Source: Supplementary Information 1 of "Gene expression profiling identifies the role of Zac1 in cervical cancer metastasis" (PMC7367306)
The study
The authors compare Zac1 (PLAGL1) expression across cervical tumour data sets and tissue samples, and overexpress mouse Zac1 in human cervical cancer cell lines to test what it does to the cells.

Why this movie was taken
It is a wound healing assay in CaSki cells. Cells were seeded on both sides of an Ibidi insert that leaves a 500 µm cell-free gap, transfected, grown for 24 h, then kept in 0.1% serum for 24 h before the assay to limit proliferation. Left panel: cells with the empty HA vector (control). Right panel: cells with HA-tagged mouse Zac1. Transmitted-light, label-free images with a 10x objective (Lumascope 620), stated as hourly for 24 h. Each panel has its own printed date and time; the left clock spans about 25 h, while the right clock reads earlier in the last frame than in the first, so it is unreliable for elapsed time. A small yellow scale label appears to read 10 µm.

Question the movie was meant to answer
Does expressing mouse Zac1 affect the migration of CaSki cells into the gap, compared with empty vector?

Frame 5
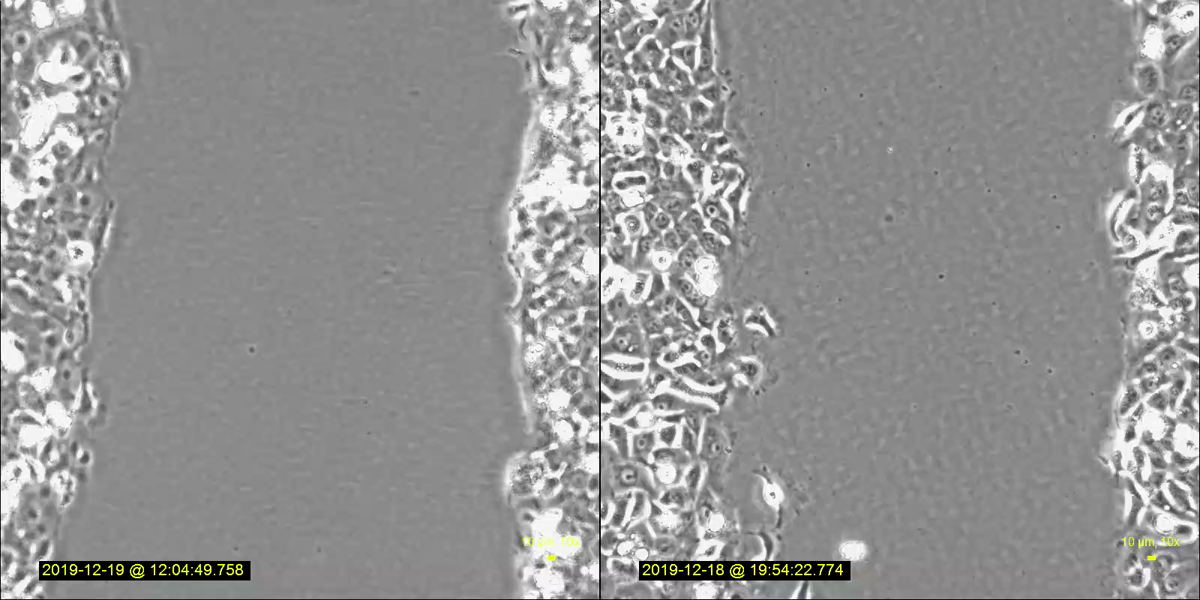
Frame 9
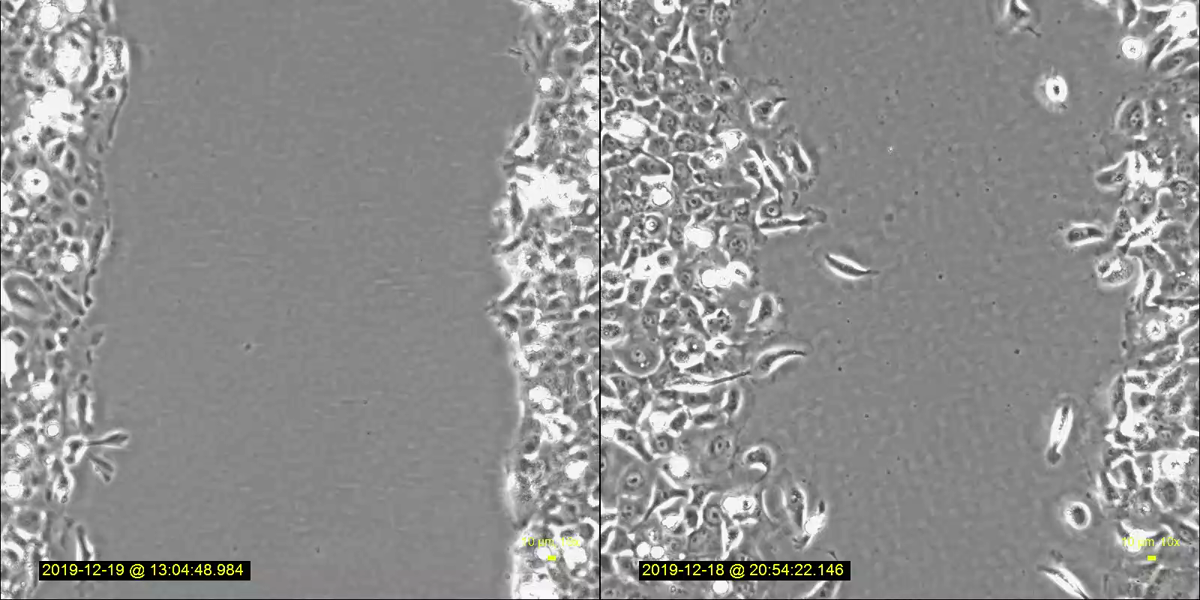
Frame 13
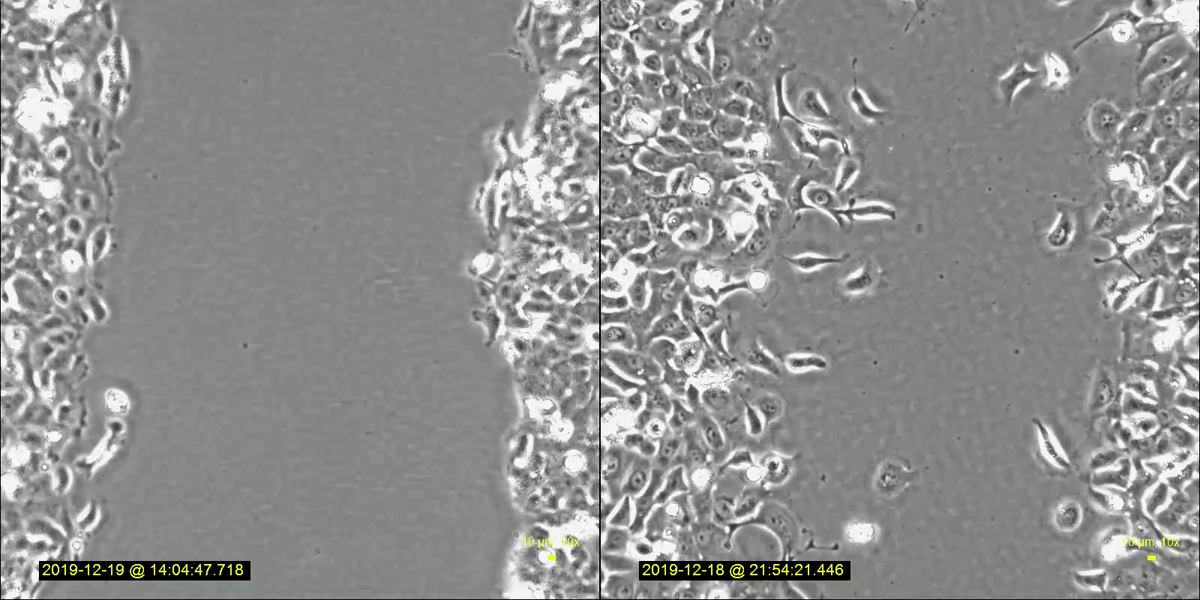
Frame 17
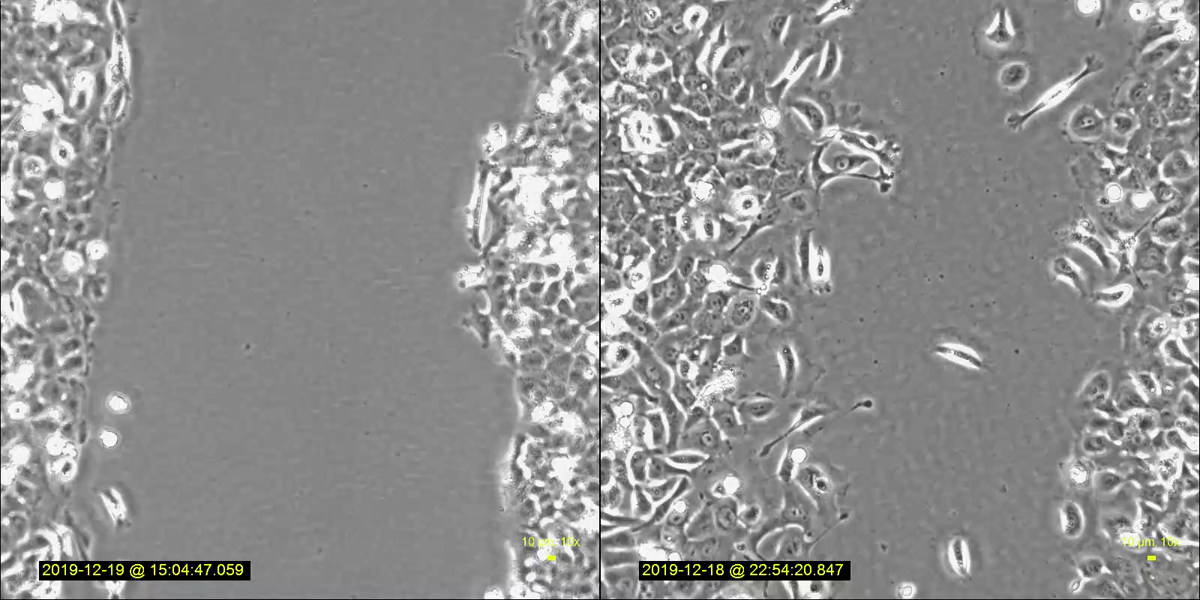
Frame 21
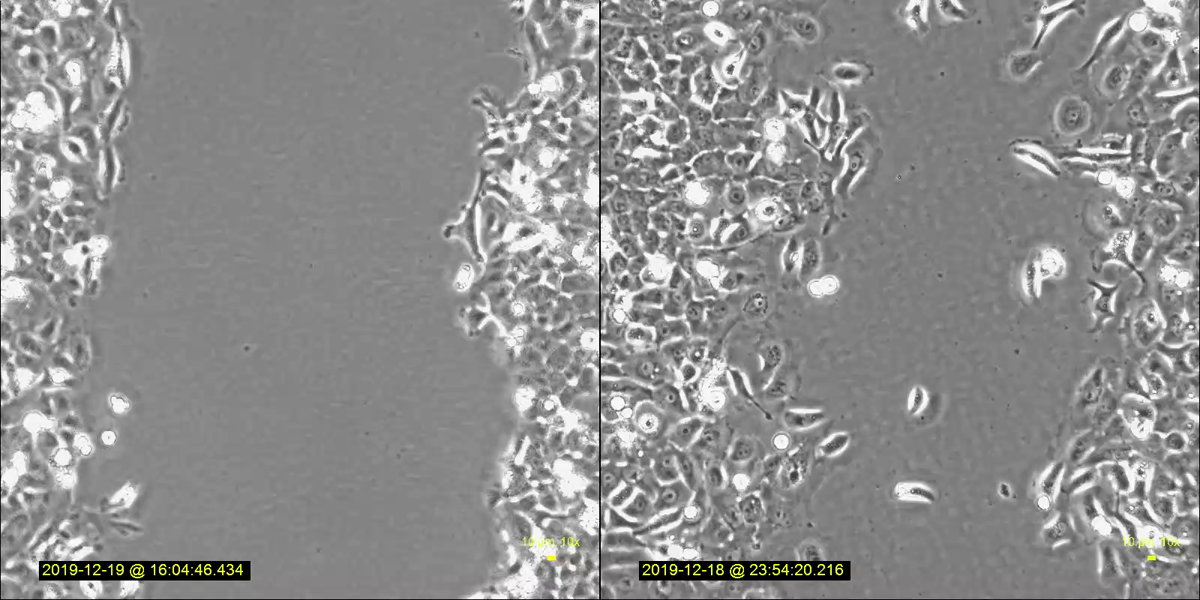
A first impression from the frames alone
Edge cells scatter as single spindles beside a sheet that stays cobbled, then meet again and flatten. Seen: from frame 9 edge cells become spindles and stand alone, while cells just behind remain polygonal neighbours. By frames 33-37 the near margin instead carries broad, disc-like flattened cells and angular neighbours in contact. The mode at that edge thus goes from spindle escape to flat spreading within about 9 h. Inference: this looks like partial, reversible loosening of junctions, not a stable switch away from the epithelial state. Flat cells could also be different cells from the early spindles.

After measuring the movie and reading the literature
Spindle cells lead, flat cells fill behind
In one field of Zac1-transfected cervical cancer cells, thin spindle cells still lead into an empty gap after 9 hours while flatter cells fill in behind, clearly at one of the two edges, and of five cells that could be followed only one seemed to change between the two shapes.

The reader proposed that edge cells in the Zac1 culture first escape as spindles and then meet and flatten, through partial, reversible loosening of junctions. That mechanism cannot be tested here: junctions were not imaged, transfected cells are unmarked, and one image an hour allows few tracks.

The movie needs repair first. It has ten hourly images, and in the first the panels are exchanged; Fig. 7C prints them correctly. The control was filmed about 16 h after the Zac1 well. Frames 5-37 are unaffected.

The shapes are real. Spindles stand alone by h2 beside a polygonal sheet. In the strip next to the old left margin, bright-edged cells give way to broad discs: the halo fraction falls from about 0.21 to 0.13 and elongated halos from 23 to 5.

This is not a switch of the whole edge. Spindles are plentiful in mid-gap at h8-h9. At the left margin the halo fraction ahead of the front stays at 0.15-0.22, while 60-120 px behind it drops from 0.41 to 0.08, at three thresholds alike. The right margin speaks against a general rule: no such contrast in the raw measure, and only a weak one once round bright cells are removed. The control also loses some halo behind its edge. So zonation is clear at one margin of two.

Do the same cells go from spindle to flat? Of five cells followed by eye, one appears narrow, then flat, then angular in contact. Four stay flat while followed, and two of these were not spindles when first recognised. Standing spindle and disc subpopulations, which the reader allowed for, therefore remain a strong rival.

Bulk CaSki blots show more vimentin and snail with E-cadherin little changed, though the vimentin band lies above a far stronger one. They fit a mixed state but say nothing of reversal. Control cells release a few spindles too, and SiHa with Zac1 do not scatter. Zac1 causation thus rests on one well against another filmed at a different time.

The paper reports migration and prints these fields, but in the passages read it does not describe the shapes. Temporary spindles at keratinocyte wound edges and spindle-shaped CaSki under TGF-beta are known. What is left is a descriptive new case. Imaging every few minutes with a Zac1 reporter and an E-cadherin label would separate placement, subpopulations and reversal.

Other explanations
1. Two standing subpopulations, spindles and discs, perhaps transfected and untransfected (about 40%; may combine with zonation, if discs advance more slowly). For: 4 of 5 followed cells stay flat, and 2 of these were not spindles when first recognised; transient, unmarked transfection. Against: track A.
2. Partial, reversible EMT with loosened junctions, caused by Zac1 (the first reader's view; about 20%). For: CaSki blots, vimentin 5.28x, snail 2.05x, E-cadherin 0.67x at 1 ug; 2.65x, 4.17x and 1.01x at 3 ug. Against: only 1 of 5 tracks changes shape; bulk blot with no time course; the uncropped vimentin band lies above a much stronger band, so the ratio is fragile. Reversal and junctions untested.
3. Switch of the whole edge from spindle to flat (about 5%). Against: spindles at the front to the end.
4. Optics or general spreading over time as the sole cause (about 10%). For: sheet and control also dim. Against: the left Zac1 zone falls further (0.03 against 0.10) and discs are visible.
5. Well differences rather than Zac1 behind the Zac1-control contrast (about 30%): different start time, one field each; control also frees a few spindles by h6-h9.

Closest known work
NEAREST: PMC7596476 (opened): wound-edge keratinocytes temporarily become spindles, migrate singly, with less E-cadherin and with vimentin plus cytokeratin; cites Arnoux 2005 'A Partial and Reversible EMT' (title only, not opened). Same: spindle escape at an epithelial wound edge. Differs: mouse skin and FGF2, no live tracking.
PMC7339474 (opened): CaSki change from polygonal to spindle with loose contacts under TGF-beta1 for 24 h. Same: cell line and shape. Differs: trigger, no re-flattening.
PMC7246951 (opened): TGF-beta speeds single keratinocytes and lowers circularity; honey reverses it. Differs: cells and trigger.
PMC7367306 (opened, source): migration and markers only.
PMC13743076 (abstract only): keratinocyte EMT during migration, then epithelial again.
LEFT AS NEW: only the live description of spindle and flat cells side by side in one mZac1 CaSki field.

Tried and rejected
Isolated-cell segmentation: failed, 0 cells found at h8-h9 where many are visible. Elongated-halo counts: kept as a regional index only. Whole-edge switch: rejected. Zonation at both margins: narrowed to one clear margin after the right side was measured. Interconversion as the general rule: narrowed to 1 of 5 tracks. Tracking a clear spindle (F): failed. Panel swap throughout: rejected, frames 1-4 only. SiHa repeat: none. Zac1 paper on cell shape: none found.

